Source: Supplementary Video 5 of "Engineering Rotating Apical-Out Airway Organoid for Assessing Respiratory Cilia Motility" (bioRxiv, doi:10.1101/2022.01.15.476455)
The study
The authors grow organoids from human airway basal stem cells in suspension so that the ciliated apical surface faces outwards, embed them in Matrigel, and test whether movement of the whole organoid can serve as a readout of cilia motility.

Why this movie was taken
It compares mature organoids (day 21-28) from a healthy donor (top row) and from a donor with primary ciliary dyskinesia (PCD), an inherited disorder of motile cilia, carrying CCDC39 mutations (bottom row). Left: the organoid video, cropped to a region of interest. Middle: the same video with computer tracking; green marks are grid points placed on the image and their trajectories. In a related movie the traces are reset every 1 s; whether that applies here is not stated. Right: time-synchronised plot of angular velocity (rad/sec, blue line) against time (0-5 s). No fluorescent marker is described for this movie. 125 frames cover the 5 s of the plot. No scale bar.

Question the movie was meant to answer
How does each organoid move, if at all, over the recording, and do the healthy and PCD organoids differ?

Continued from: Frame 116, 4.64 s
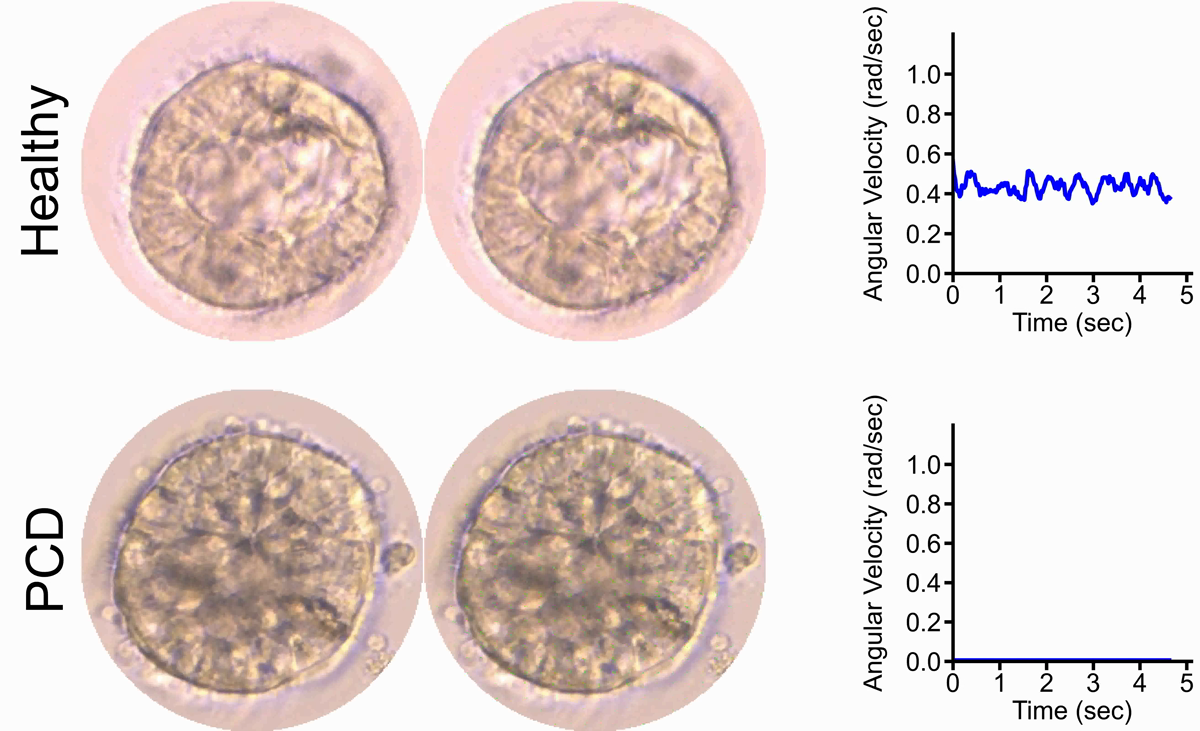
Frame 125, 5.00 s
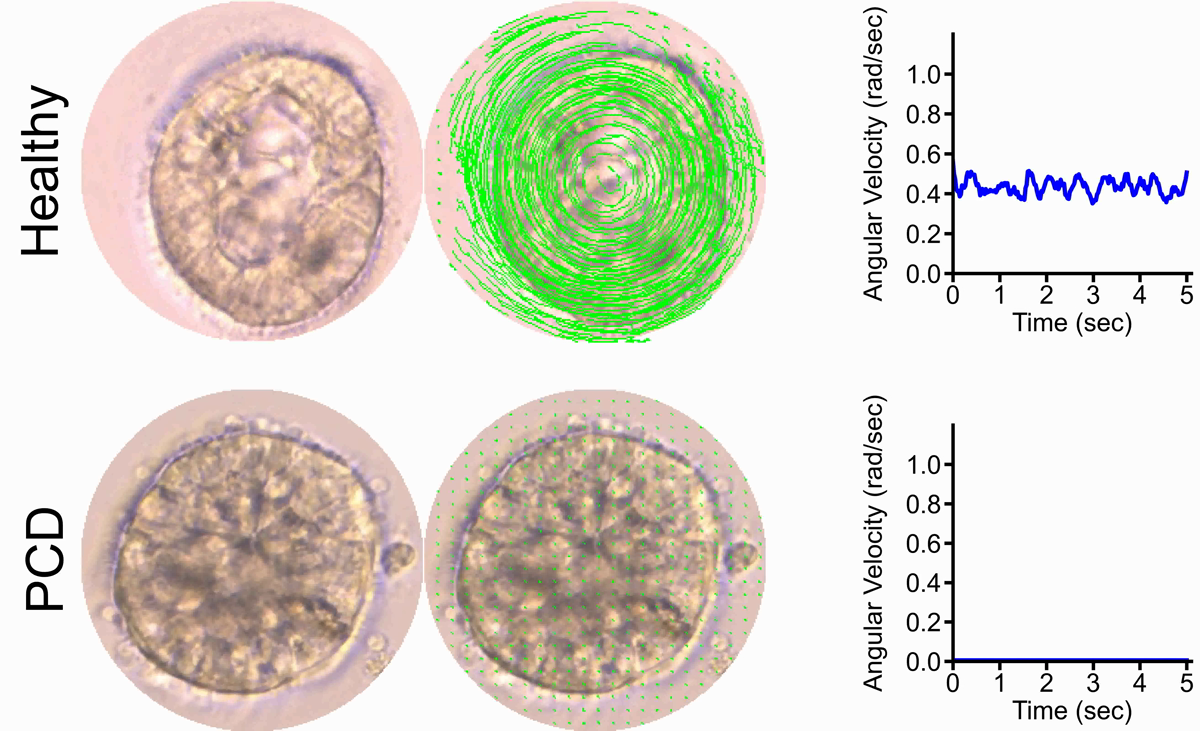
The healthy organoid's cilia drive it counterclockwise to the end. A dark spot in its lower wall swings past the lower margin to the flank, roughly 65° or 7° per frame, with a sharply bordered rounded body beside it. The cavity narrows to an upright oval as the ball slides sideways, much as around 3.2-3.4 s, so a steady tilted spin still explains its changing outline. Plotted speed climbs from about 0.38 to 0.5 rad/sec, mostly in the last few frames, without a comparable change in the visible turn, so it need not mean stronger ciliary drive.

Over the movie, the plot averages about 0.43 rad/sec, or only a third of a turn, whereas the organoid makes about two and three-quarter visible turns. Fast playback remains likely but unproven.

The PCD organoid's tracked points stay as dots and its velocity near zero throughout. This fits CCDC39 loss crippling ciliary bending, but one organoid per donor cannot exclude misaligned beating, sparse cilia or a tighter gel.

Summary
Each organoid is a closed airway epithelium meant to carry its cilia on the outside. At this scale viscosity dominates, so the ball turns only while ciliary beating adds up to a net torque against the surrounding fluid and gel.

The healthy organoid spun counterclockwise from the first interval to 5.00 s. Wall and cavity turned together, as in a nearly rigid shell, while the farthest tracked points stayed almost still, so it probably slips inside its gel pocket. It made about two and three-quarter visible turns. Its cavity outline changed as it turned, but nearly identical views returned every 1.8 s or so (0.93, 2.74 and 4.48 s; 0.00 and 1.85 s), which fits a stable, tilted axis. Its centre also circled once per turn, by about 4% of its diameter, without drifting away. Plotted velocity fluctuated mostly between about 0.35 and 0.5 rad/sec, averaging about 0.43.

The PCD organoid did not detectably turn or drift. From other work, CCDC39 loss disrupts inner dynein arms and nexin-dynein links, leaving cilia stiff and ineffective [PMC11274998].

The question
The healthy organoid rotates continuously with a slight wobble; the PCD organoid stays still. The movie answers this clearly for these two organoids. At 1.45, 4.03 and 5.00 s, healthy tracks form concentric arcs while PCD points remain dots and velocity stays near zero.

It answers only partly whether rotation reports cilia motility, because individual beats are not resolved here. Two things outside this movie help. In the study's companion movie, EHNA, a known dynein inhibitor, stops a rotating organoid while an untreated one keeps turning. The authors also report no obvious ciliary beating in PCD organoids when they measured it directly. Against a simple reading, some healthy nasal spheroids beat their cilia without rotating [PMC5364668], so misaligned beating, sparse cilia or a tighter gel could also stop rotation. Absolute speed is uncertain: the visible turning is about eight times faster than plotted, and a seven- to tenfold gap appears in the other tracked movies of the study. It therefore probably comes from playback or from how velocity is computed, not from this organoid. Some frames also seem to be missing at track resets.

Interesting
First, the spin axis stays stable over nearly three turns. This could mean that beat directions share a lasting alignment across the epithelium, or that the gel pocket fixes the axis. I am fairly sure of the recurrence, unsure of its cause. One organoid in a companion movie turns clockwise instead, so the sense of rotation is not the same for all organoids. Mapping basal-foot orientation and releasing organoids from gel would separate the causes.

Second, plotted velocity fluctuates, but neither the visible turning nor the organoid's posture follows it consistently. Tracking error is therefore a leading explanation; drag on an oval body or changing ciliary drive could still contribute. Longer recordings at full frame rate, with velocity compared against orientation and ciliary beat frequency, would test this.

Third, the fine fringe on the healthy organoid is patchy, and hair-like and smooth stretches travel round with the wall. That suggests uneven ciliation that can still give net torque, with moderate confidence because focus also changes. Staining cilia after filming would test it. The solid look of the PCD organoid is probably not a sign of disease, since rotating organoids in the companion movies can also lack a clear cavity. The round bodies on its surface might be shed cells that weak flow fails to clear, but that is a guess from one organoid; viability staining and CCDC39-corrected organoids would test it.

